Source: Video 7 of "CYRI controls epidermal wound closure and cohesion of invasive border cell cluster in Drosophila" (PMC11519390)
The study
The authors use a pulsed UV laser to destroy single cells, or small groups of cells, in the abdominal epidermis of living Drosophila pupae about 18 h after puparium formation, film the wounds, and test the role of CYRI, a protein that interacts with the small GTPase Rac1.

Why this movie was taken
It compares a control (left, da-Gal4 driver only) with epidermis in which cyri is knocked down by RNAi (right, cyri RNAi driven by da-Gal4). Both express Abi-GFP, a tagged subunit of the WAVE regulatory complex (an activator of the Arp2/3 actin nucleator), used to report where that complex is. The display is greyscale and appears inverted, so darker should mean more signal. Spinning-disc microscopy, one image every 30 s; ablation at t = 0. The printed clock runs from 00:00 to 24:00 (min:s), although the caption says 30 min. Scale bar 50 µm.

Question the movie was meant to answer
Where is Abi-GFP found in epidermal cells after a laser wound, and does its distribution or intensity depend on cyri?

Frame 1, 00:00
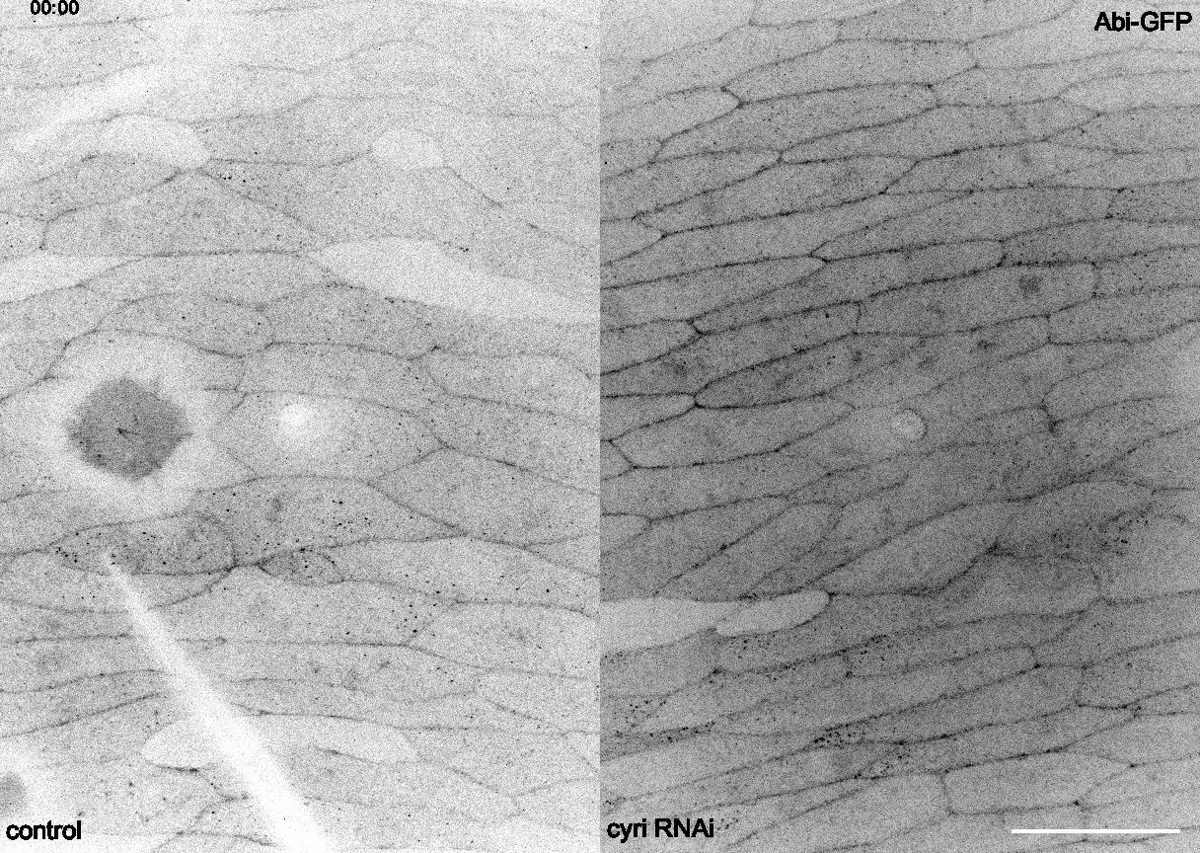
The abdominal epidermis is a single sheet of large, flat larval epidermal cells joined at their borders. When one is killed, its neighbours normally close the gap with contractile actomyosin and Arp2/3-built protrusions. Active Rac1 recruits and switches on the WAVE complex, which contains Abi, and that complex activates Arp2/3 at the membrane. In other cells, CYRI binds active Rac1 and limits this step, so its loss might put more WAVE complex at membranes, or keep it there longer. The experiment tests whether this holds around a wound.

At t = 0 both sheets are essentially still intact in outline. Abi-GFP traces the elongated cells along their junctions, with a diffuse cytoplasmic pool and scattered puncta of unknown identity. A small pale spot within one cell near the middle of each sheet probably marks the laser hit, as local bleaching or damage. No Abi-GFP has visibly gathered around it, so the neighbours have not yet responded by this readout.

Borders, especially some cell corners, already stand out more in the cyri RNAi sheet. That would fit more junctional WAVE complex before wounding, but its cytoplasm is darker too, so expression, focus or display scaling could contribute. This is a baseline difference to carry forward, not a wound effect.

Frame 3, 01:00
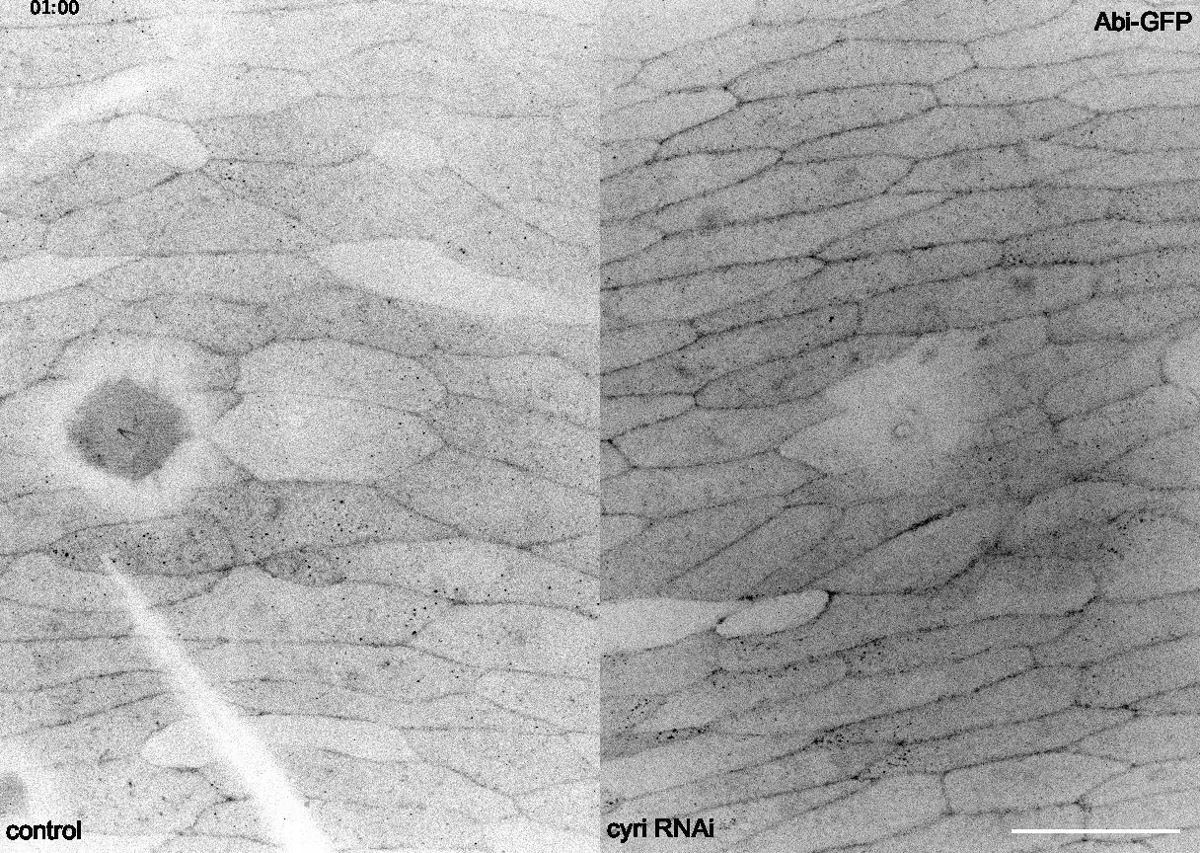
The laser-hit cells are losing their contents. Cytoplasmic Abi-GFP drops within the first 30 s, too fast for protein turnover, so it probably escapes through ruptured membranes, although bleaching could add to the loss. In the control, two adjoining cells pale while their shared border stays faintly visible, so damage probably reached beyond the one cell I first suggested. In the cyri RNAi sheet, a cleared area about 50 µm across has swallowed the borders inside it. Its angular edge on one side follows surviving neighbours, while the other side is still blurred.

The neighbours have not yet built a continuous Abi-GFP rim in either sheet. One border near the cyri RNAi wound has darkened sharply by 01:00, possibly early WAVE complex recruitment, but membrane overlap or folding under altered tension could look the same. Some strong baseline cell corners have faded away from the wound, so focus or bleaching may affect that genotype difference.

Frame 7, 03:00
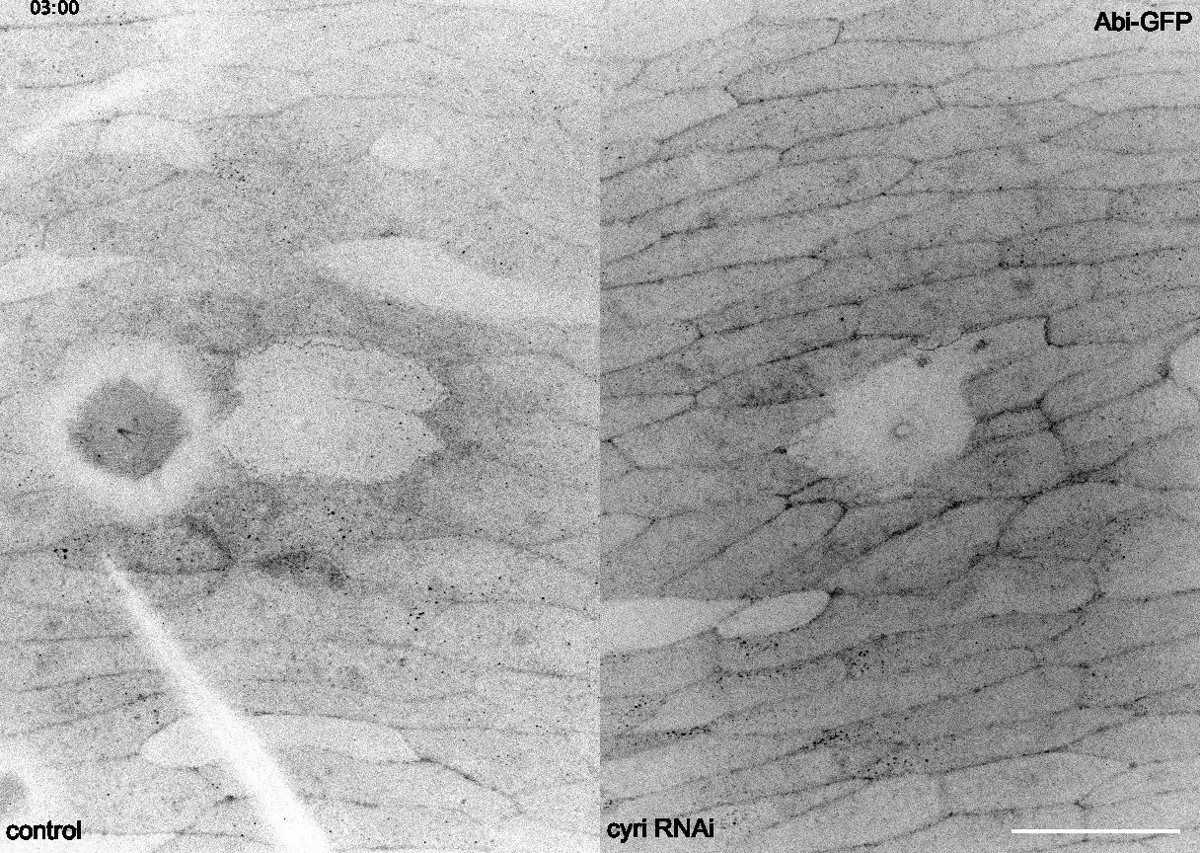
The surviving neighbours are beginning to remodel the membranes facing the dead cells. In the control, their smooth wound margin becomes finely scalloped by 02:30-03:00, with a thin wavy Abi-GFP line along part of it. This probably marks early WAVE-driven ruffling, although slackening or detachment of the old border could also wrinkle it. From about 02:00 their cytoplasm darkens, first and most strongly beside the wound and then more weakly in cells further out, while many junctions between them fade. Puncta in one of these cells stay sharp, so a simple focal shift is less likely than Abi leaving junctions in response to a spreading wound signal, though a dimple travelling through the sheet could look similar. One half of the dead cells' shared border has faded and the other half remains. The gap has barely narrowed.

In the cyri RNAi sheet, the blurred side of the wound resolves into a sharp edge. The neighbours concentrate Abi-GFP most strongly along the borders between themselves, especially from 02:30, rather than in a continuous rim. Two of these borders, 7-8 µm apart, flank a narrow strip of cytoplasm that never cleared, probably the tapered end of a surviving cell or a resealed end of a hit one. More active Rac1 holding WAVE complex at such borders would fit CYRI loss, but tissue folding could contribute. Closure cannot yet be compared, since this wound's starting edge was unclear.

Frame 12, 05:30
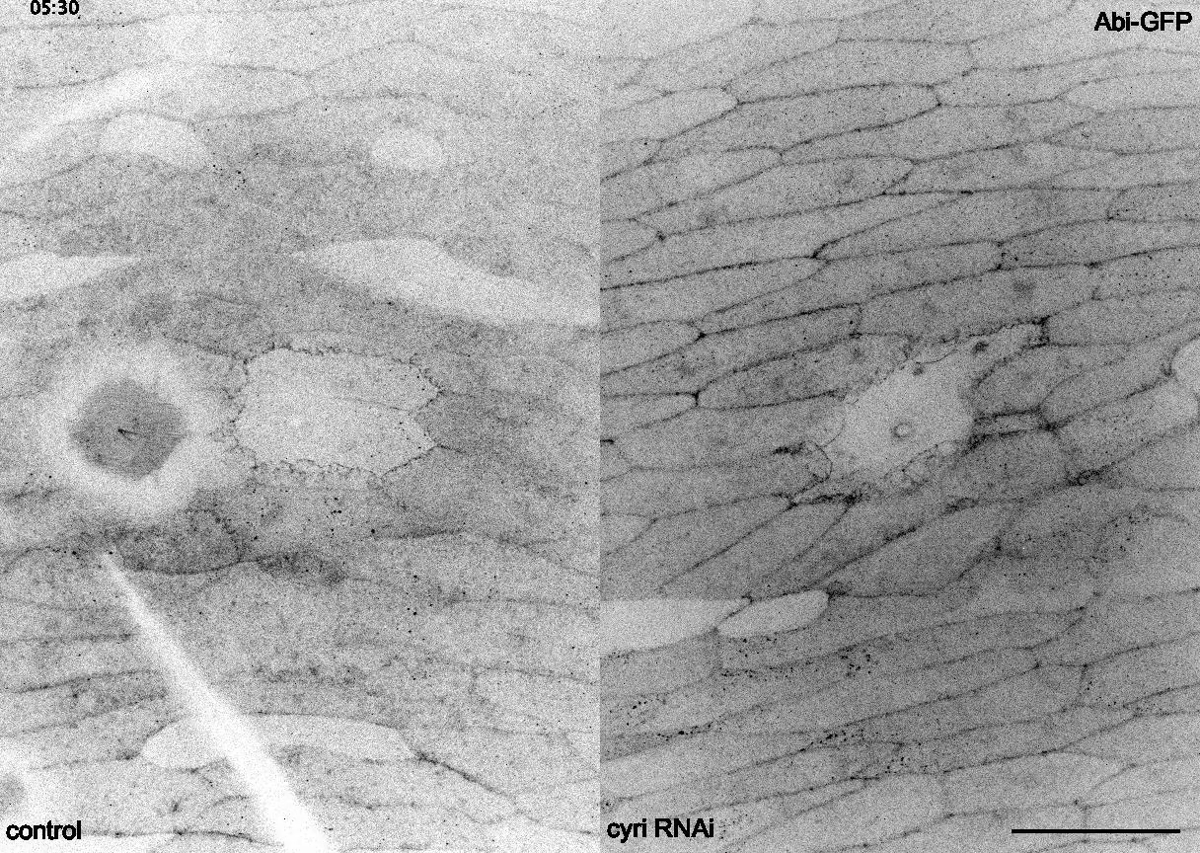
The control neighbours are now assembling WAVE complex at their wound-facing membranes. The patchy, wavy Abi-GFP line of 03:00 spreads around most of the gap by about 04:30, then sharpens into a beaded, scalloped rim. Its strengthening favours active recruitment, probably with Arp2/3-driven ruffling, over simple slackening of the old border, although folded membrane would also concentrate signal. The gap has lost only about a tenth of its area, so recruitment precedes most of the closure. The dead cells' shared border is still visible along about half its length, so the hit cells' remains have not been fully cleared.

The cyri RNAi neighbours concentrate WAVE complex sooner and build a less even edge. By now their strong Abi-GFP signal near the wound covers several times the area it does in the control. A thin curved front appears on one side by about 04:00, with grey cytoplasm behind it, consistent with a cell spreading into the gap. The two parallel borders strengthen most. Elsewhere, a border between a wound-edge cell and the cell behind it begins to fray into clumps. Earlier, stronger Rac1-WAVE activity would fit CYRI loss, but higher baseline signal and possible folding still prevent a firm comparison.

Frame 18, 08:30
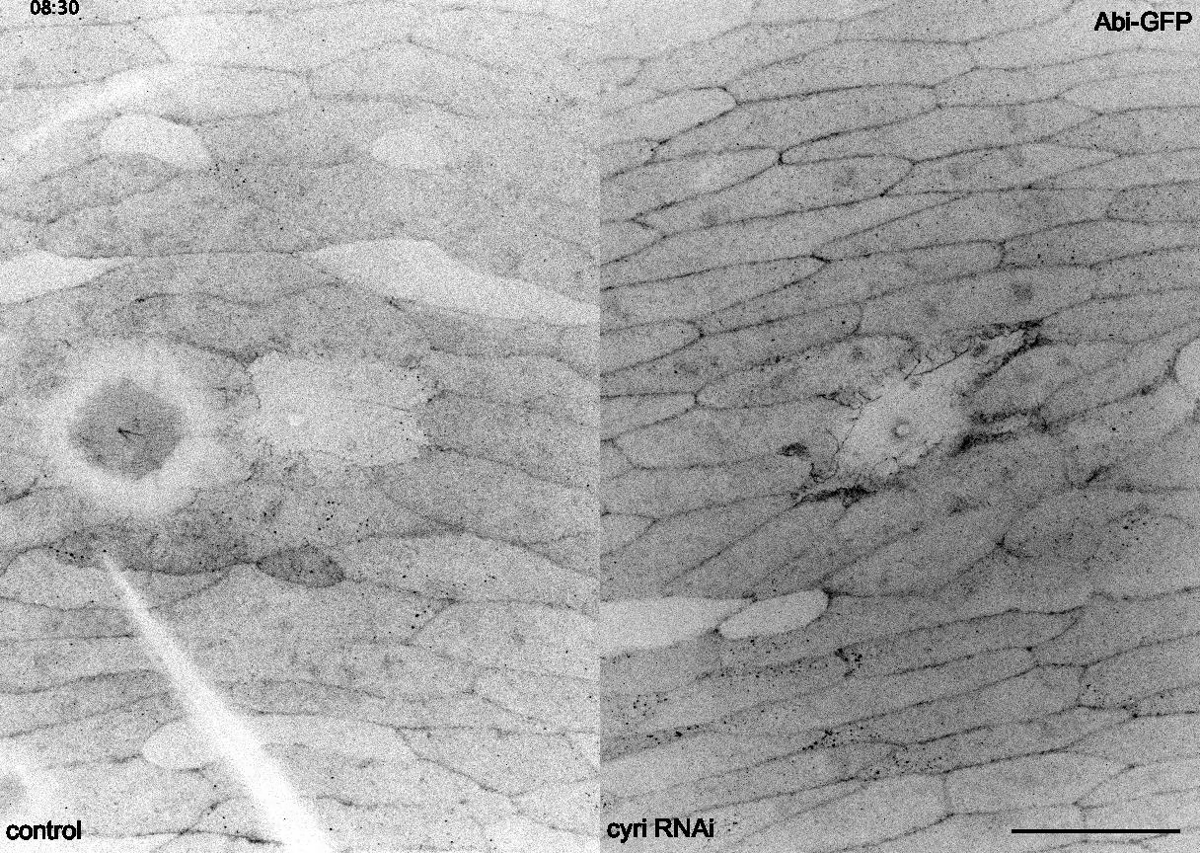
The control neighbours are pushing thin membrane into the gap. On one side their beaded Abi-GFP line moves inward by about 5 µm between 04:30 and 07:30 and flattens into a thin, smooth front, as a spreading lamella would. By 08:30 that front breaks into faint fragments. The overall Abi-GFP near the wound does not fall, so the signal spreads out rather than shuts down. The gap loses about a tenth of its area over these three minutes.

In the cyri RNAi sheet, the neighbours keep accumulating Abi-GFP. The borders meeting the wound broaden into dense, fringed bands, and the irregular edge advances enough to remove about a quarter of the gap. Distant junctions do not darken in parallel, so display scaling cannot easily explain this local build-up. It fits excess Rac1-WAVE activity driving Arp2/3 ruffles without CYRI, though bunched membrane probably adds signal.

Two cyri RNAi cells beside the wound are probably also fusing. The border between a wound-edge cell and the cell behind it breaks into fragments and disappears by about 08:00, while intact borders nearby stay sharp, so focus does not explain the loss. Wounds in the pupal notum show the same kind of border breakdown, where cytoplasmic mixing proves it is fusion (PMC13597085).

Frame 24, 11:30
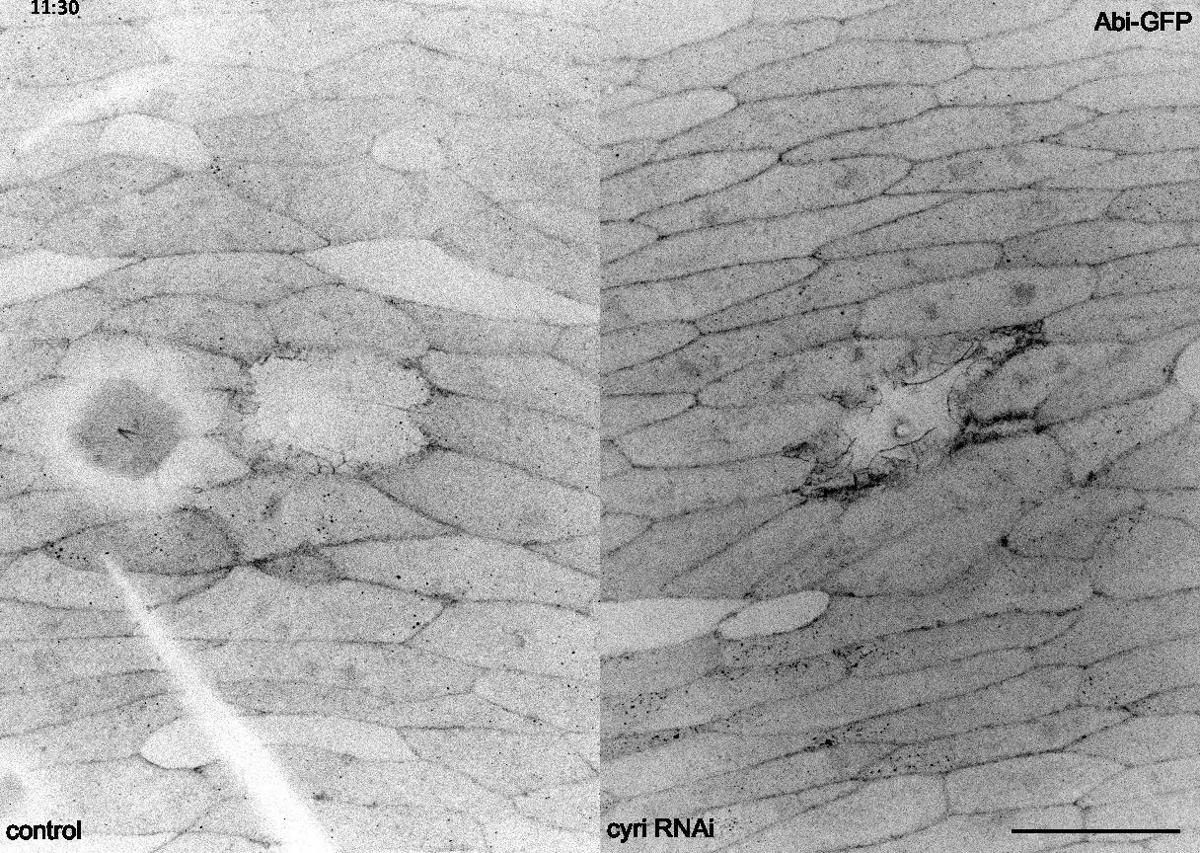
The control neighbours now build up WAVE complex strongly at the wound edge. From about 09:30 their Abi-GFP rim thickens, and by 11:30 it is beaded and scalloped, with short branched threads at some edges, consistent with Arp2/3-driven ruffling. Junctions beside the wound regain Abi-GFP over the same period, while those farther away change little, so this looks more like local recruitment than a return of focus. The gap loses about a sixth of its area, so these cells are closing it steadily.

In the cyri RNAi sheet, the neighbours advance unevenly and reduce the gap by nearly half, to a small, star-shaped opening. Thin Abi-GFP-lined folds or ruffles fill former wound space, while dense bands persist at its corners. The two parallel borders thicken into fringed bands on either side of their strip of cytoplasm. Stronger WAVE accumulation still fits CYRI loss, but membrane crowding in a narrowing gap would also concentrate signal, and the starting wounds differed.

A second cyri RNAi border, between two cells next to the one already lost, is fading, and the grey levels of the cells on its two sides have become equal. Together these favour cells joining into a larger shared territory.

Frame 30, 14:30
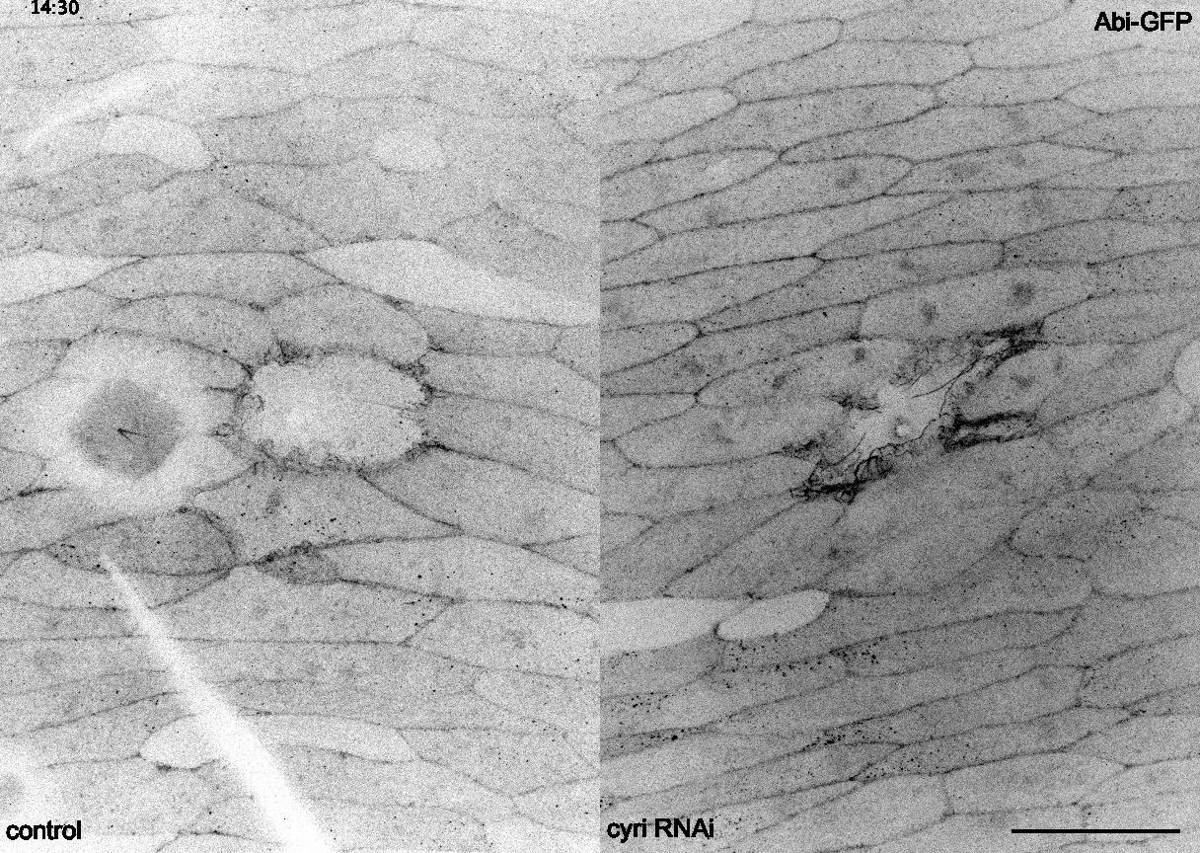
The control neighbours are strengthening WAVE complex recruitment at the wound edge. Their beaded Abi-GFP rim thickens into clumps and small loops around most of the gap, including the side that was weakest. The rim gains more than distant junctions do, so focus alone is an unlikely explanation, and sustained Arp2/3-driven ruffling is probable. The gap becomes slightly rounder and loses about another seventh of its area, leaving a little over half of what was open at 01:00.

In the cyri RNAi sheet, the neighbours keep spreading gradually, reducing the opening to a narrow, branched slit. Thin Abi-GFP fronts border it, with grey cytoplasm behind them, while looped, net-like signal builds up at one end. A third border, just outside the paired fringed bands, has almost gone, although the border continuing outward from the bands stays sharp; this again fits fusion near the wound.

The control rim is now about as dark against its surroundings as the cyri RNAi bands, so the genotypes differ less in peak signal than in timing and spread: without CYRI the build-up came several minutes earlier and extends further back from the edge. That fits unrestrained Rac1-WAVE activity, though a faster-moving edge would also leave signal behind, and membrane crowding still contributes.

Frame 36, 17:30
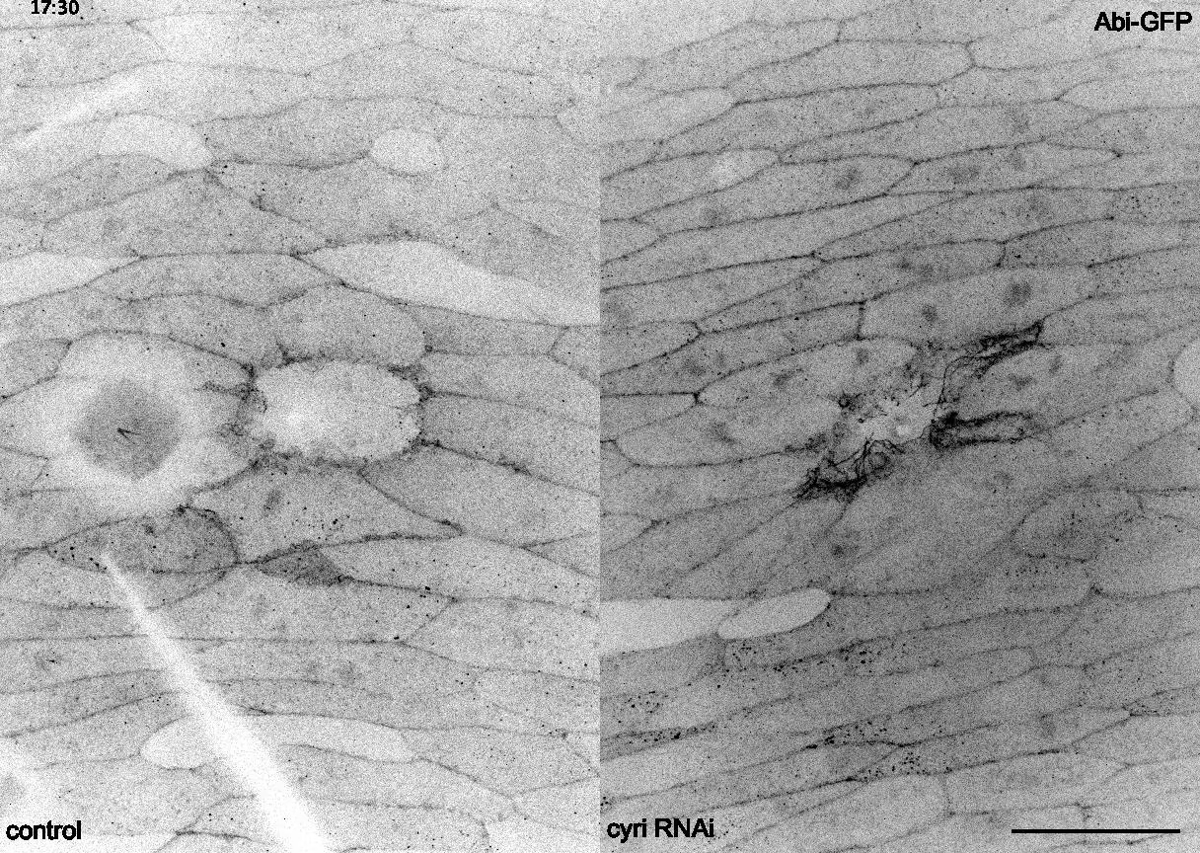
The cyri RNAi neighbours are close to covering their wound. The branched slit of 14:30 loses most of its long arm as grey cytoplasm and Abi-GFP-lined membrane fill it, halving the opening and leaving it small and irregular. Loops at the opposite end condense into a thicker tangle, and the paired fringed bands still flank their strip of cytoplasm. WAVE complex therefore stays concentrated even where the gap has largely filled, which fits poor removal of Rac1-WAVE signalling without CYRI, although leftover folded membrane could also keep the signal high.

The control neighbours keep drawing their edge in, and the gap loses about another seventh of its area. Their loops and clumps change from one frame to the next, as expected of active ruffles, and by 17:30 much of the rim is flatter and smoother, with Abi-GFP strongest where cell-cell borders meet the wound. Tension along the edge, probably from unlabelled actomyosin, could smooth it this way. Some adjoining borders also carry Abi-GFP, so signal away from the edge is not unique to cyri RNAi; there it is broader.

